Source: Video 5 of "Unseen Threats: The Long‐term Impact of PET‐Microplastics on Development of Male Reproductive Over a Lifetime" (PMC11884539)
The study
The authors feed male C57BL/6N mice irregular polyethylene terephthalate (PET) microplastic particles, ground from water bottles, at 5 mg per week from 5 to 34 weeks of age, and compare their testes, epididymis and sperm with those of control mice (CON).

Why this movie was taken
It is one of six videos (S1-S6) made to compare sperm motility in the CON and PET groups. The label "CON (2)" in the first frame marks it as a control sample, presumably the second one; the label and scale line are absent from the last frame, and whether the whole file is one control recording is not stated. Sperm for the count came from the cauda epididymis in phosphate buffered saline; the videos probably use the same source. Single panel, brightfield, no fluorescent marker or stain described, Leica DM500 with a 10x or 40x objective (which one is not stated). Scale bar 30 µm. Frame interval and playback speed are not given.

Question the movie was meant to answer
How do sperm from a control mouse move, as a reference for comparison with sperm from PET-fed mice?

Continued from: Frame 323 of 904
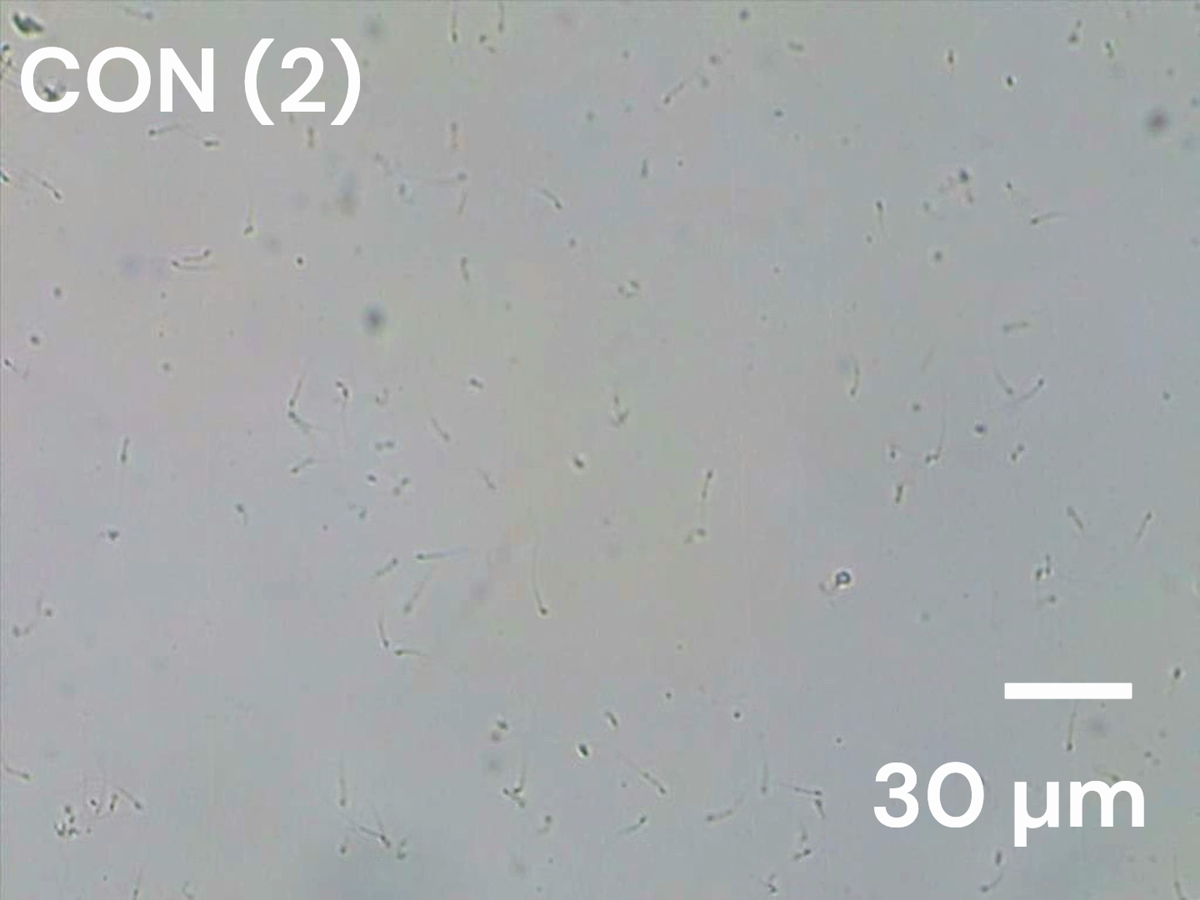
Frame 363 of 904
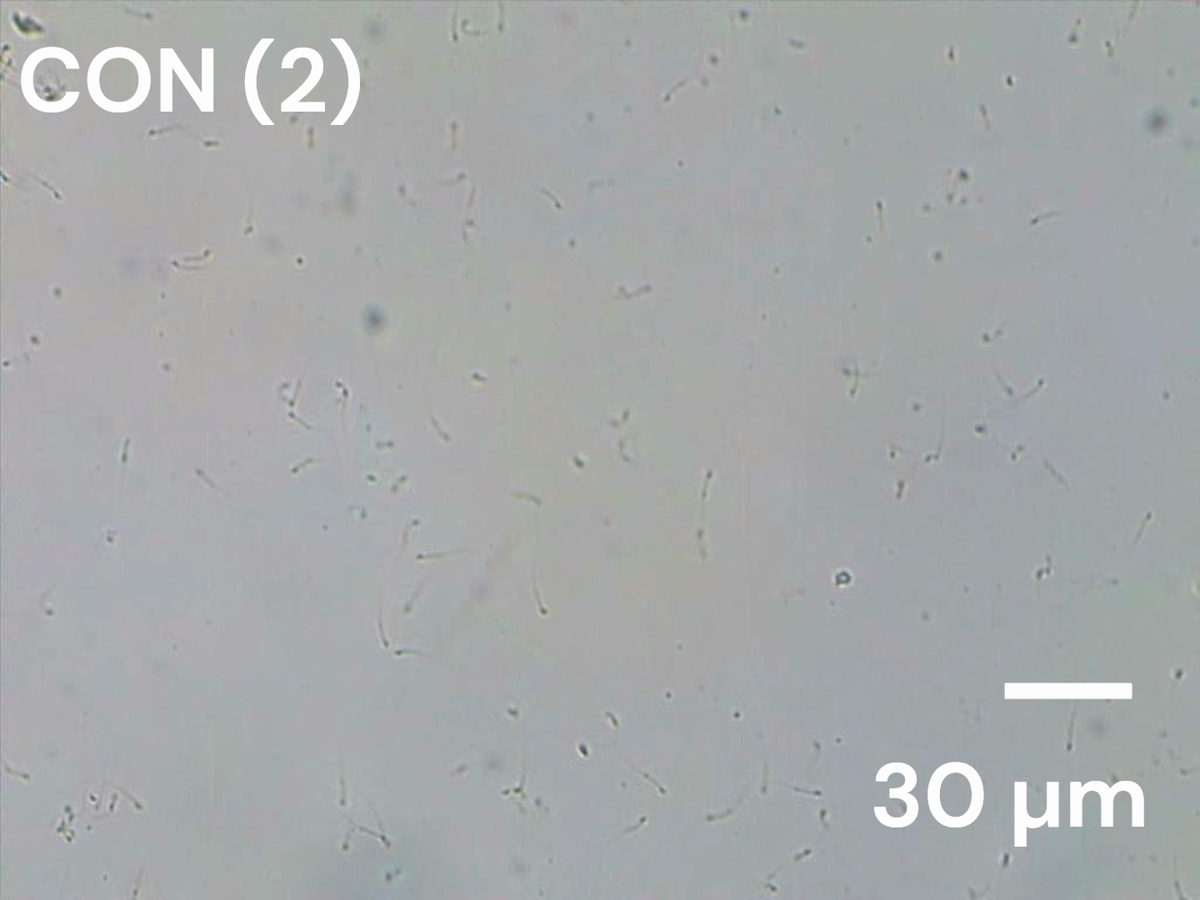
The control sperm continue to swim independently, and the merged outlines just above the centre now resolve into two cells. They read in turn as a branched cluster, one straight rod, a U and a long curve, then as two separate bodies, one above the other. Both are therefore still bending, and overlap explains the earlier compact shape without requiring adhesion, though I cannot tell which cell is which.

Around them, free sperm take different headings. Left of the centre, one moves in small steps right and slightly down, shrinking to a dot before lengthening again, as expected from rolling or out-of-plane bending. Higher up, one hooks, fades and moves upward, while another drifts left and dims, probably leaving focus. Such divergent paths again argue for dynein-driven propulsion over flow.

The upper flexing cell and the lower sperm of the end-to-end pair still bend repeatedly on the spot, so apparent tethering continues to waste thrust without visibly stopping the beat.

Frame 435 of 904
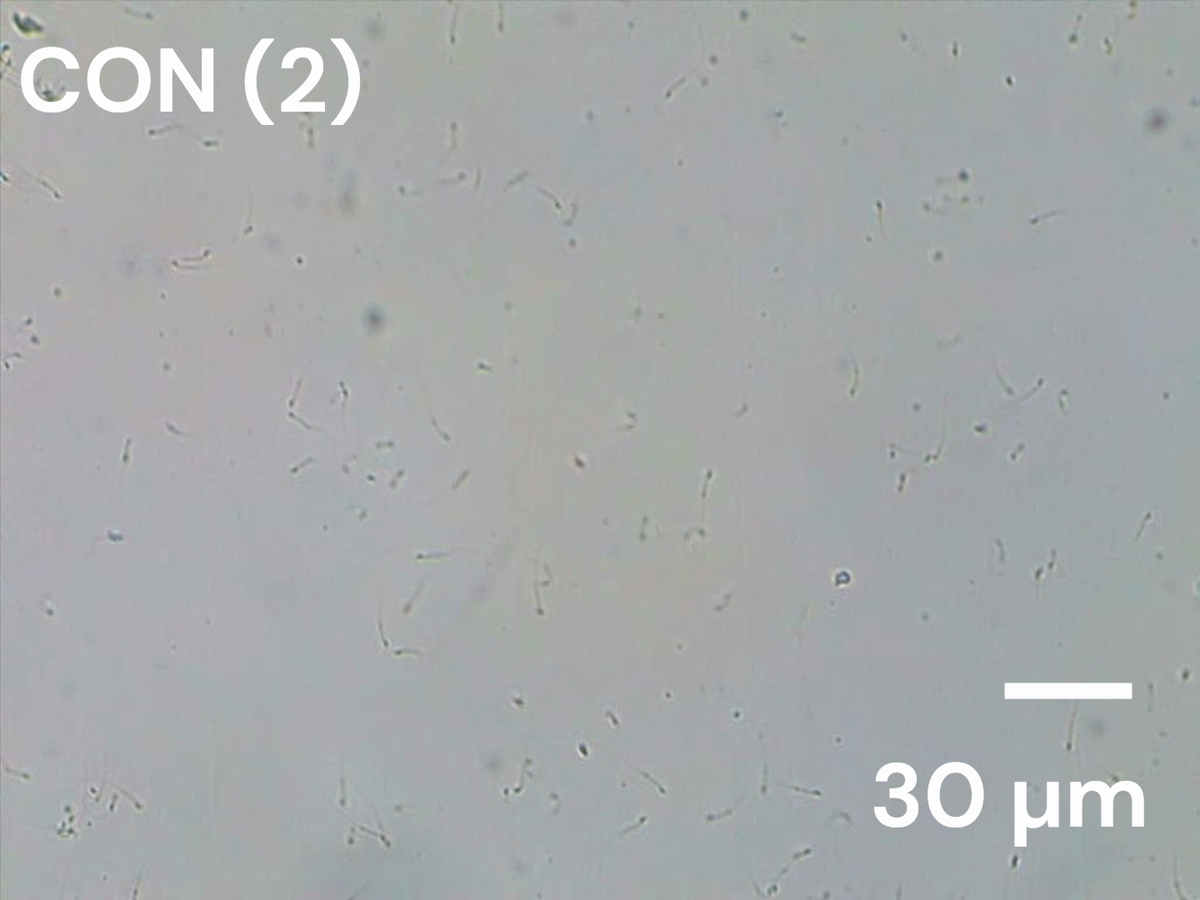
The two sperm that overlapped just above the centre now part. One keeps flexing on the spot while the other travels steadily down until well separated. This favours a swimmer passing a tethered neighbour over adhesion, although its identity through the overlap remains inferred.

Other free cells also turn repeated bends into sustained progress. Left of the centre, one sperm moves down alongside a stationary, straight-tailed cell as another moves up and right; higher up, two more take opposing diagonals. Below and right of the centre, another advances leftward. Such independent headings again indicate dynein-driven propulsion.

The upper flexing cell fades, slips slightly downward and ends as two faint spots, so my suggestion of a firm anchor there weakens; it may be loosely held, or swimming almost in place while leaving focus. The lower cell of the end-to-end pair still alternates between hook and straight beside its fixed neighbour. With the V-shaped and touching-heads pairs still in place, the mixed motility persists without obvious decline.

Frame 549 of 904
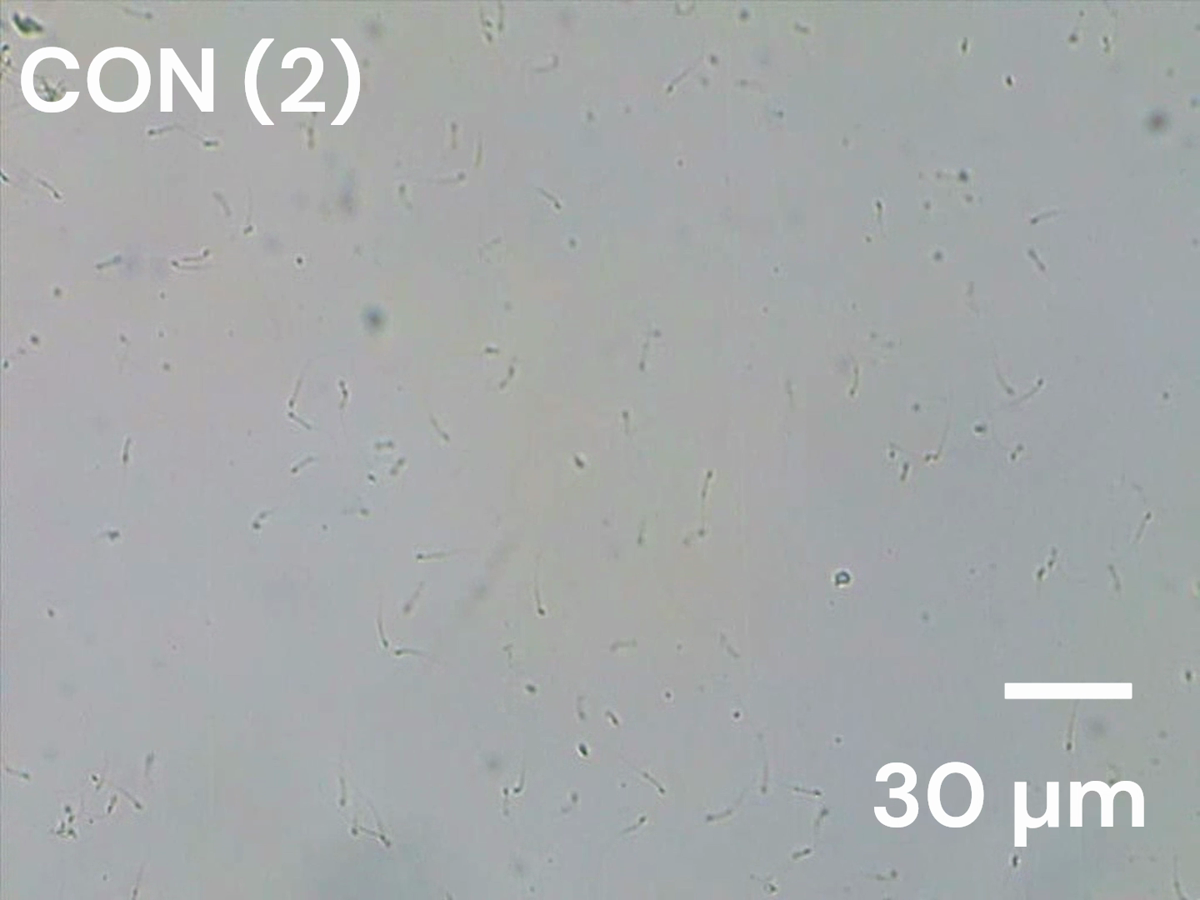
The free control sperm sustain directed swimming across this whole interval, so their axonemes still have ATP to work with. The swimmer that left the tethered cell above the centre keeps going down, then bears right. A second sperm comes in from the upper right, overlaps the upper cell of the end-to-end pair and leaves down and left, ending almost where the first swimmer began. The same spot therefore holds a different cell, a caution against judging motility from separated images.

Left of the centre, another sperm climbs steadily up and right, while one to the lower right keeps heading left. The sperm beside the straight-tailed cell passes its head and swims on below, down and right, as a different sperm climbs from below on the other side. These crossing paths cannot come from one shared flow.

The tethered cell above the centre and the lower cell of the end-to-end pair keep flexing in place. The upper flexing cell, faint for most of the interval, slips downward and right by about one visible cell length and ends sharply visible, so it is not firmly anchored. It probably had lost focus, and now gains ground several times more slowly than the free swimmers. The V-shaped and touching-heads pairs remain fixed.

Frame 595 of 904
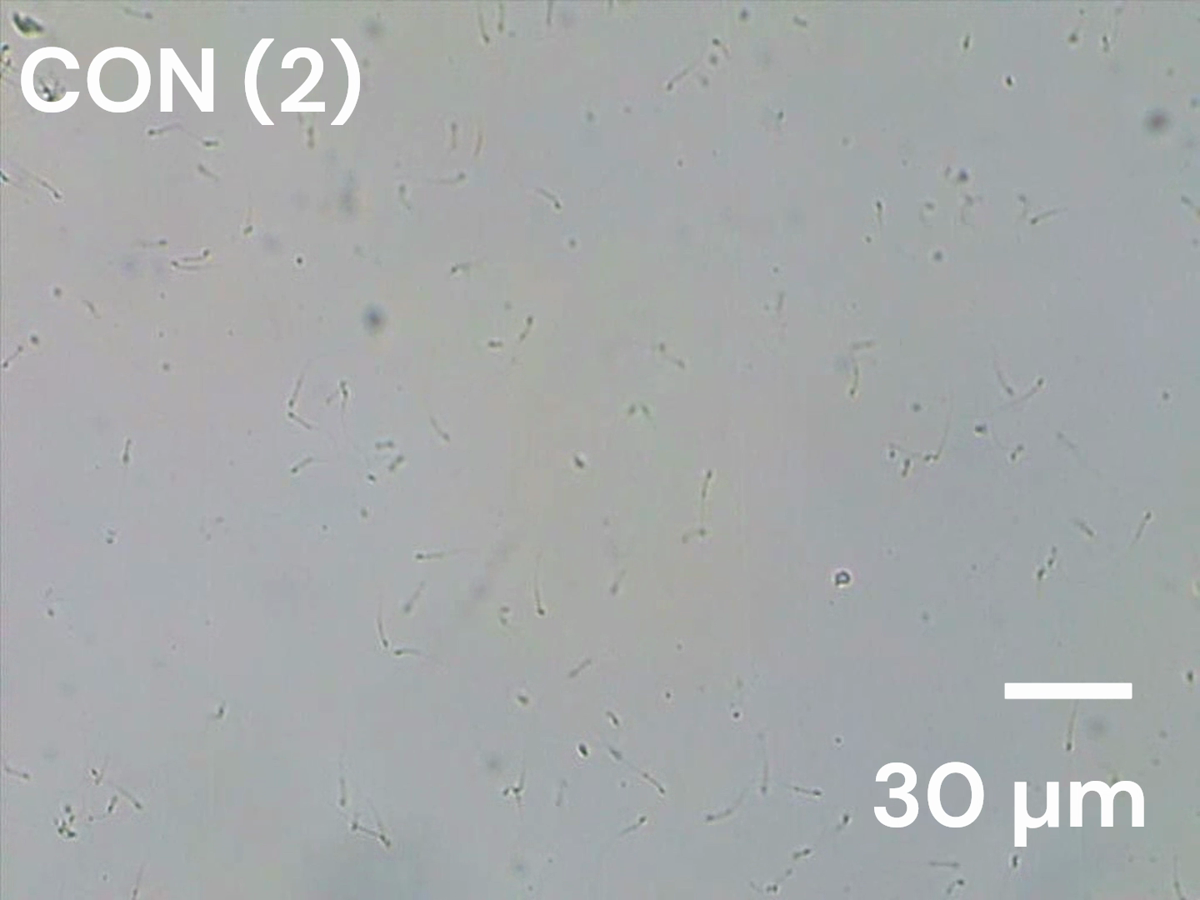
The tethered and free control sperm keep beating, and similar flexing motion again gives very different travel. The upper flexing cell, now sharply visible, goes from hook to straight rod, closed curve and slanted rod while edging down and right by about half a visible cell length. It is therefore a loosely held or barely progressive sperm rather than one fixed at a point. The tethered cell below it likewise opens and folds, but on its spot.

Just left of them, one of two close neighbours bends repeatedly and works its way up past the other, so its thrust yields progress. The other, short and without visible bending, only creeps upward by a small fraction of a cell length. Weak swimming or slow drift of an unattached cell could both do that. The free sperm below the centre inches down and left, shrinking to a faint dot before lengthening again, as rolling or a focus change would produce. Lower down, another swims left.

Near the straight-tailed cell, the sperm that was climbing from below keeps rising along its left side. It is not the cell that swam down past the head, which leaves below the centre, so neither reverses. The V-shaped and touching-heads pairs remain fixed.

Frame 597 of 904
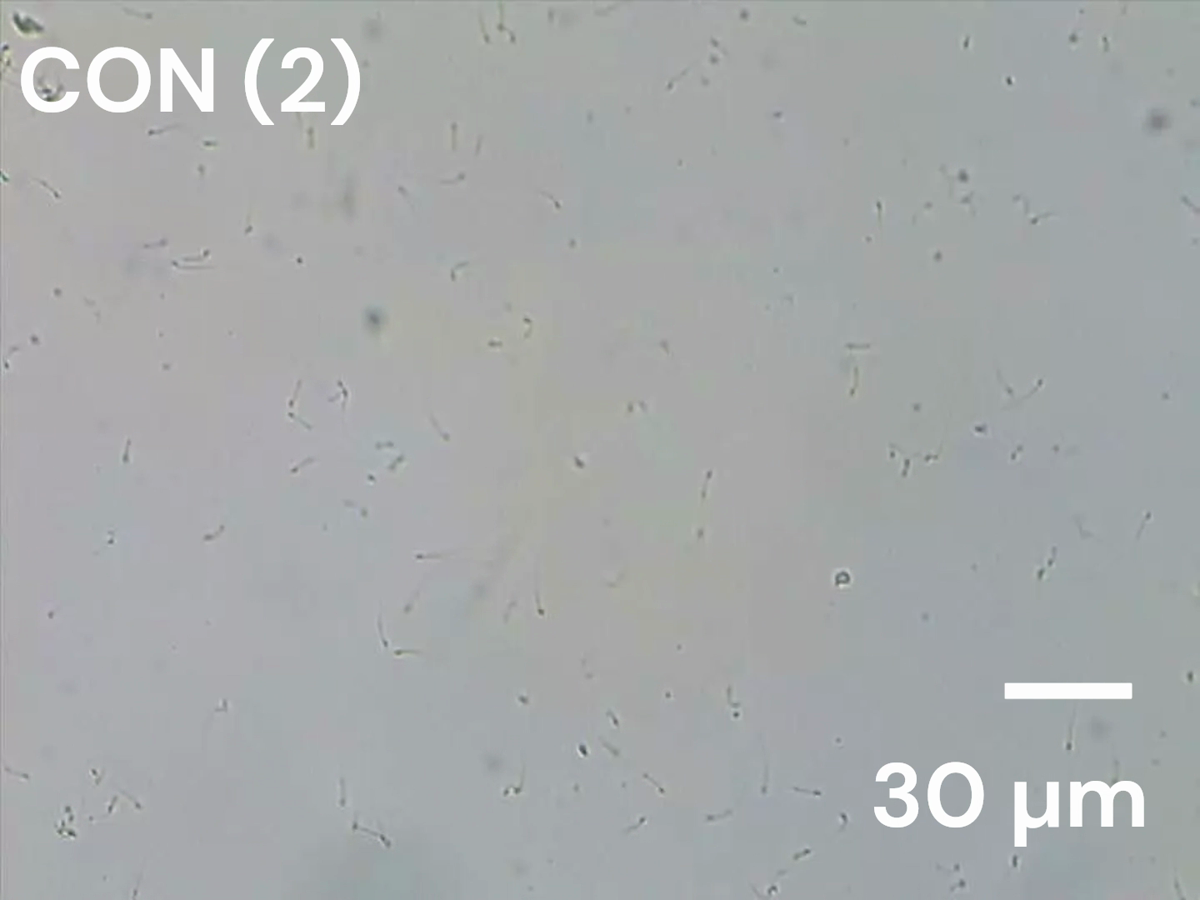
The active sperm again change flagellar posture within two frames while barely moving, so the axonemes still cycle through bends quickly, with each bend giving little travel. The upper flexing cell above the centre goes from a slanted rod to a compact hook with little displacement, and the tethered cell below it closes from an open, inverted V to a smaller arch. The hooking cell beside the V-shaped pair curls from nearly straight, and the lower cell of the end-to-end pair loses its sideways hook.

In the right half, one straight sperm becomes bent and faint beside an upright neighbour that keeps its posture, while another above it shrinks from a streak to a dot. The dot fits rolling or out-of-plane bending.

Thin distal tails fade on moving and stationary cells alike, the reverse of frame 299. This is probably compression, not flagella stopping. The V-shaped and touching-heads pairs remain fixed, and no progressive path can be judged over so short an interval.

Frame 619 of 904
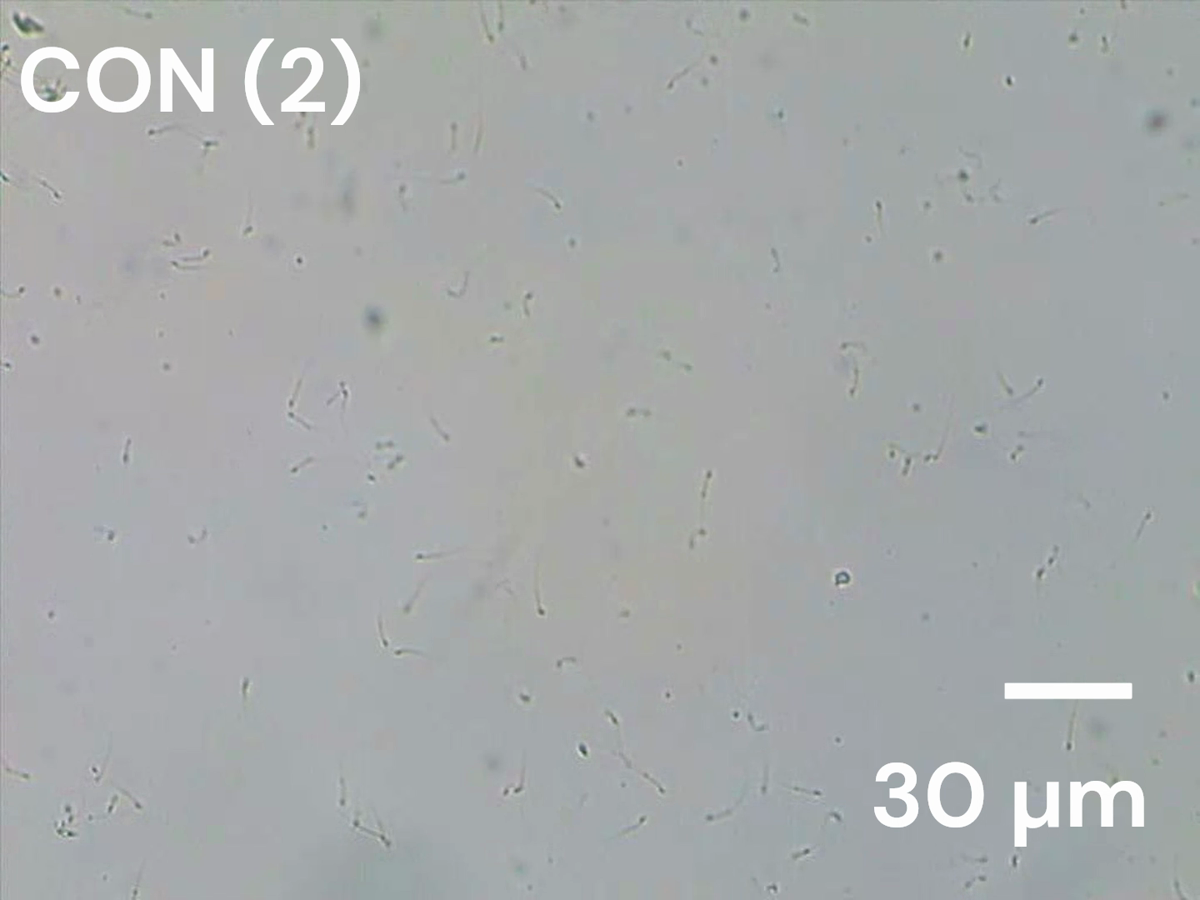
The free control sperm still convert bending into slow progress along separate paths. Below the centre, the swimmer now goes down and slightly right instead of left, its outline shrinking from a curve to a dot as it rolls or leaves focus; the cell beneath it moves left. The sperm left of the straight-tailed cell keeps climbing, and above the centre another continues up past its short, almost stationary neighbour.

The apparently held sperm spend similar bending on almost no travel. The upper flexing cell passes through a closed ring, a faint dot, an arc and a slanted form, the cell below it arches and flattens, and the lower cell of the end-to-end pair hooks, straightens and hooks again. Such reversals suggest active, dynein-driven bending, not drifting dead cells.

Every active cell pauses together early in the interval and again near the end. Sperm beating independently would not stop and restart at the same instant, so these are almost certainly repeated video frames rather than a shared arrest, and beat rates remain unreadable. The V-shaped and touching-heads pairs stay fixed.

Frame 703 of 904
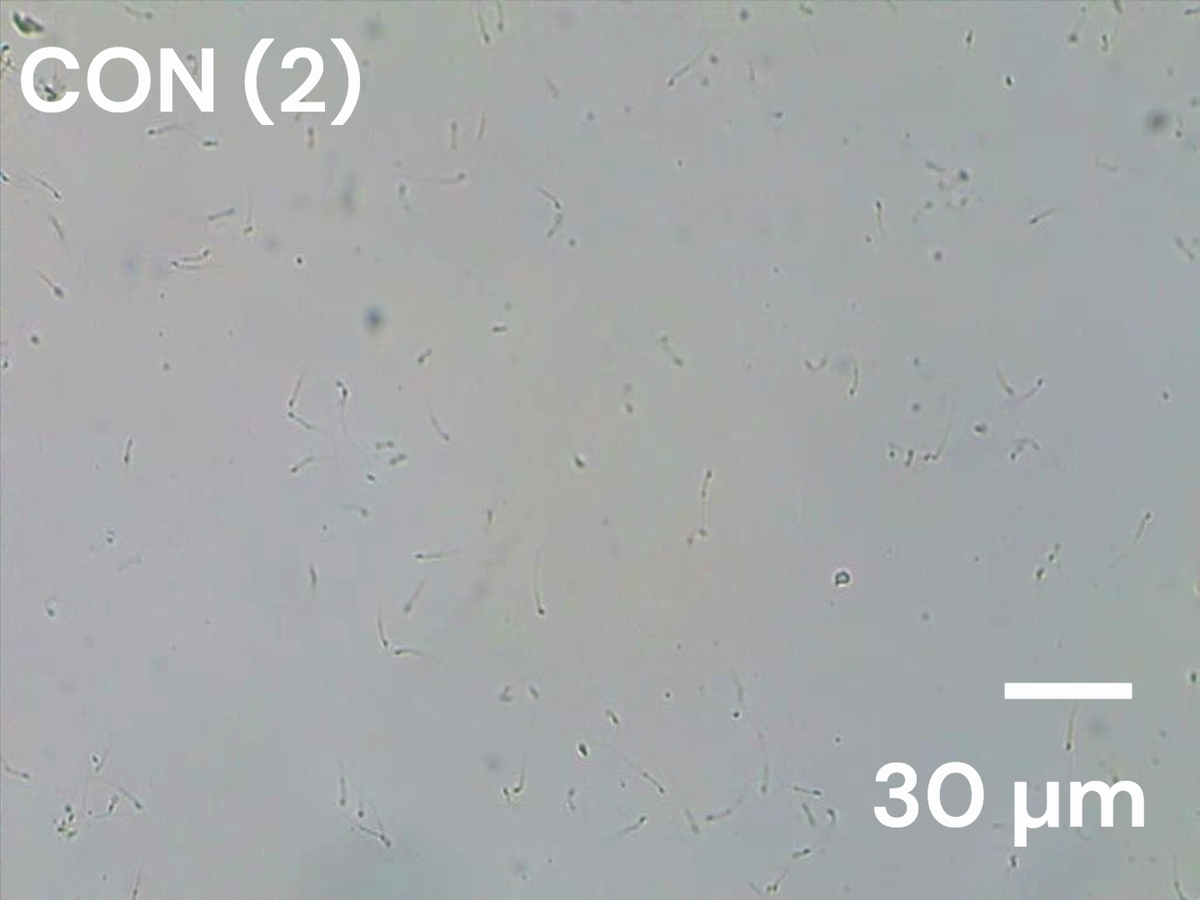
The free control sperm keep swimming through the whole interval, and their paths diverge too much for flow. Above the centre, one climbs past its short neighbour, which itself creeps upward by only about a third of a cell length, and ends just below another sperm that has not moved. A cell to its left heads steadily down and left. Below the centre, one swimmer advances down and right as the cell beneath it goes left. The sperm left of the straight-tailed cell keeps rising on the same heading, so its progress is sustained.

To the right, an arched sperm that overlapped an upright neighbour moves off to the left while the neighbour stays, so that overlap was probably only a passing one.

The apparently held cells still work: the lower tethered sperm swings from nearly horizontal to upright, and the lower cell of the end-to-end pair hooks and straightens. The V-shaped and touching-heads pairs remain fixed. Motility shows no visible decline, so available ATP still supports the beat.

